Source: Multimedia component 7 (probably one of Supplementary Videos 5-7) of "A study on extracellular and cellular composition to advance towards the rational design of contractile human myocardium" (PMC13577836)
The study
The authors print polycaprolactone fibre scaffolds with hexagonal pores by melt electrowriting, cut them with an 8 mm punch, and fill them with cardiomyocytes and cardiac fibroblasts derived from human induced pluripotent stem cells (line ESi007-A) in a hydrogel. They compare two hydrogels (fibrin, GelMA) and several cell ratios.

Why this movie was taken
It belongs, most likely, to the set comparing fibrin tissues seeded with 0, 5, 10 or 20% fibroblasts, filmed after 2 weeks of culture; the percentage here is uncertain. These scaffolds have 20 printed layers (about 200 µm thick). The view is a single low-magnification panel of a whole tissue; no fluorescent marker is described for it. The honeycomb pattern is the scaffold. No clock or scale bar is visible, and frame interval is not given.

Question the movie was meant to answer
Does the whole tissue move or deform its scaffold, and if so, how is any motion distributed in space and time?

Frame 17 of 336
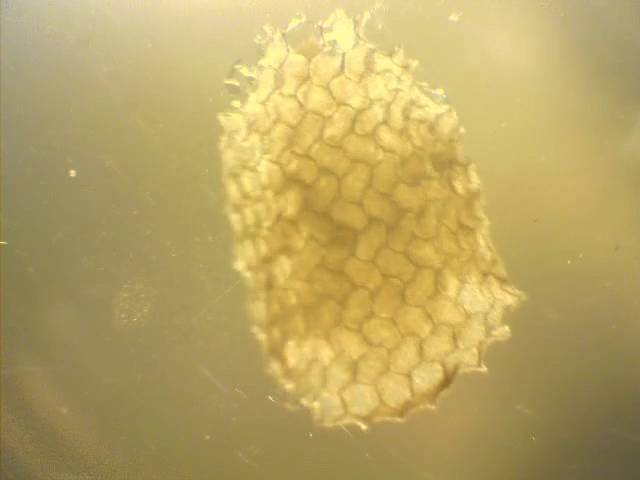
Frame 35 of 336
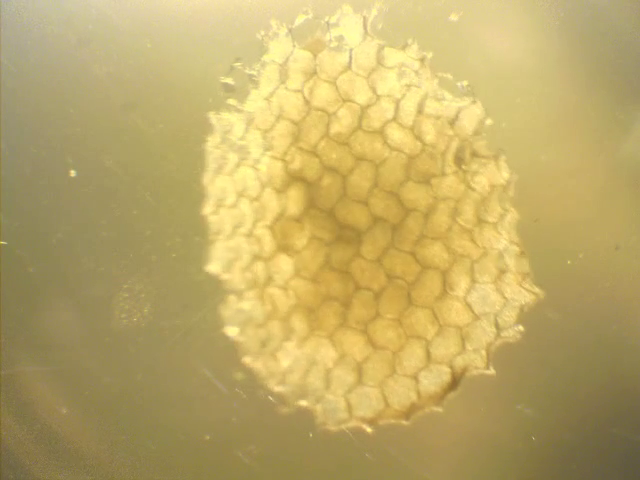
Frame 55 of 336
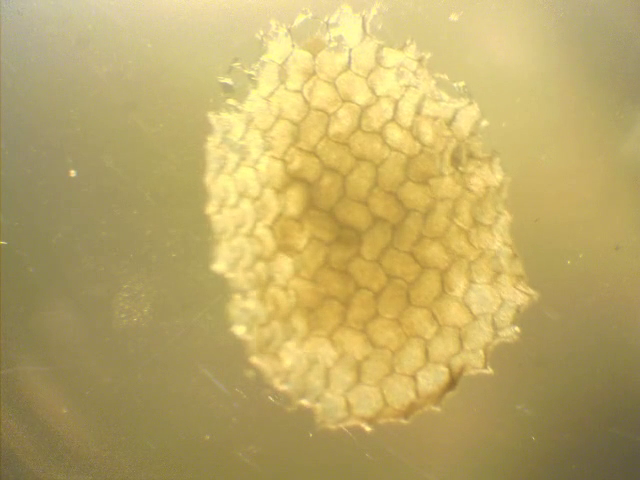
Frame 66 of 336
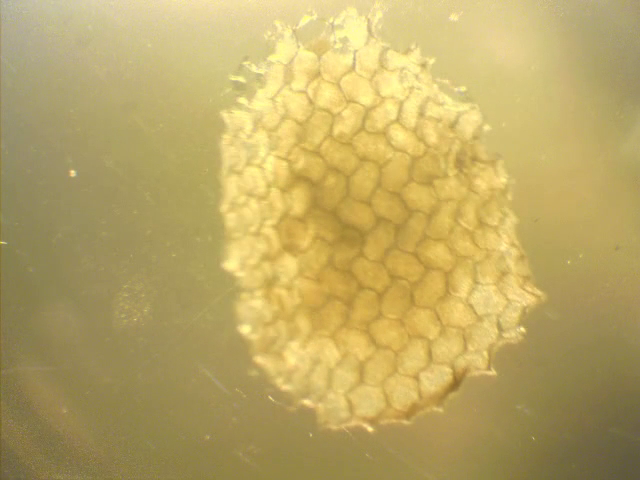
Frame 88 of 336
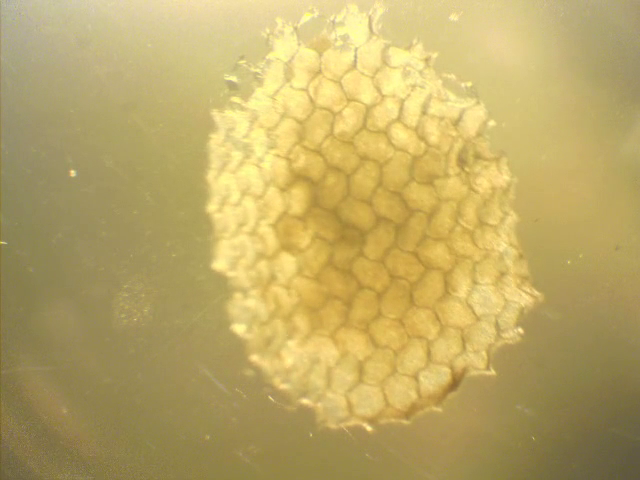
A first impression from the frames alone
The beating tissue turns in one direction, one small step per beat. Seen: in every rest the upper end lies further toward the right flank than in the rest before (compare 10, 106, 173, 240, 307, 336), while debris stays still. The kymograph of the lower right rim shows the rest position shifting in steps that coincide with beats, with little drift during rests. From the notes: in a beat tracked closely, the upper end held its place while the lower end was drawn about 1% of the width the other way; on release the lower end returned and the upper end swung about 2%. The total turn is about 9 degrees. Inference: a nearly symmetric, elastic contraction gives no lasting displacement unless grip or drag differs between pull and release, so the tissue may ratchet on the dish like a simple crawler. The background does not mention locomotion, and it would bias any motion analysis that uses one fixed rest frame as reference.

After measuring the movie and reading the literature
Beating heart patches shuffle and turn each beat
A patch of lab-grown human heart muscle turned about one degree in the same direction with each of ten beats and stayed still between beats, and three sister patches also turned beat by beat, one of them in the opposite direction.

Heart patches made for repair are filmed to see how strongly they contract. In this movie the patch also travels. What drives the travel could not be tested: no film shows contact with the dish, fluid flow or blocked contraction.

What is seen is clear. Over ten beats the patch turned clockwise ten times, by 0.5-1.15 degrees, 8.7 degrees in all, about a wandering pivot at or below its lower end. In eleven of eleven rests rotation was at most 0.04 degrees, with a sub-pixel slip mostly backwards. The method recovered a known 0.9 degree turn. A streak uncovered when the flank lifts kept its place in 13 of 13 frames.

In this tissue the two halves of the beat differ. During contraction the lower end is drawn a few pixels left, while the upper end moves sideways by no more than a pixel. On release the lower end returns and the upper end jumps 5-9 pixels right, in ten of ten beats. The first reader had seen this in one.

All three other whole tissues opened also turn with the beat: mmc8 clockwise in six of six beats, three of them poorly fitted; mmc10 clockwise in three of three; mmc9 anticlockwise in four of four. With mmc7 that is 20 of 20 well-fitted beats in four tissues. The timing does not generalise. In mmc10 most of the sideways shift of the top comes during contraction, and in mmc8 the upper left moves in contraction and partly returns. A jump on release belongs to mmc7 only.

The best reading is that lopsided beating makes an unanchored sheet shuffle. The left flank of mmc7 sweeps in further than the right. That uneven grip is the cause is inference. Fluid recoil is the main rival, though mmc10 speaks against recoil at release as the general cause. Steady flow and a moving dish fit less well. No rule linking the fold to the direction was found.

The passages read in the paper mention motion and scaffold deformation in videos 5-8, not turning. The one supplement adds nothing; figure images were not available. The nearest paper opened describes muscle-driven walkers built asymmetric (PMC9417571), and the need for an adaptive reference in beating cells is known (PMC6895104). What is left is a new case of a familiar kind. Its practical point is that free patches should be re-registered at each beat before strain is measured.

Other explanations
1) Fluid recoil or flapping (about 35% as main cause). FOR: in mmc7 the step comes at fast release; if playback is real time, Reynolds number could be about 10-50 (inference), so inertia may matter. AGAINST: in mmc10 most of the top's net shift comes in contraction, so recoil at release is not a general cause; not excluded without tracers. 2) Steady medium flow acting only when the tissue is lifted (about 5%). FOR: would be gated by beats. AGAINST: in mmc7 the top does not move sideways during the contracted plateau. 3) Dish or camera movement (under 2%). AGAINST: fixed streak in mmc7, well edge fixed within 0.13 px in mmc8. Caution: a black fibre at the same pixels in mmc8, mmc9 and mmc10 is probably optical dust and proves nothing about the dish. 4) Remodelling or creep (about 2%). AGAINST: a rigid fit describes most patches to 0.25-0.6 px; creep in mmc7 rests mostly runs backwards. 5) Splicing artefact (under 1%). AGAINST: smooth tracks and repetition in other files.

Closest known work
PMC9417571 (opened, passages) is nearest: muscle-driven biobots walk in one direction when built asymmetric, and leg-surface friction matters. Same: cyclic contraction plus asymmetry gives net travel. Differs: designed legged skeletons with stimulated muscle. PMC6895104 (opened, passages): adaptive-reference image correlation for beating cardiomyocytes, because a stationary reference is lacking. Same: the warning about a fixed reference frame. Differs: the passages read report no beat-driven travel. Not opened, abstracts only: PMC9243582 (inchworm robot) and PMC7560679 (hydrogel crawler using friction change), neither living tissue. Ten searches returned no report of stepwise turning of a cardiac patch. What is left as new: the beat-by-beat turn measured in undesigned, flat, spontaneously beating human cardiac patches.

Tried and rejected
Camera or dish motion: rejected (fixed streak, fixed well edge). Continuous drift: rejected for rotation; sub-pixel backward creep remains in mmc7 and up to about 1.5 px in mmc8. Steady flow: disfavoured. The general claim that the step comes only on release: rejected by mmc10 and mmc8. Failed or unreliable measurements: debris template matching was noisy (up to 1.8 px in y) or failed at frame edges; a streak template including the tissue edge failed, replaced by; the well-edge patch in mmc10 shifted by up to about 15 px, mostly along the edge direction and in both directions (aperture problem or tissue intrusion), so it is not usable; mmc9 frame 50 was beat onset, so pairs ending there were poor and were redone to frames 34-44, where that script later stopped with an error on a motionless pair; mmc8 beats 1, 5 and 6 fit poorly; the lower right track in mmc9 failed.

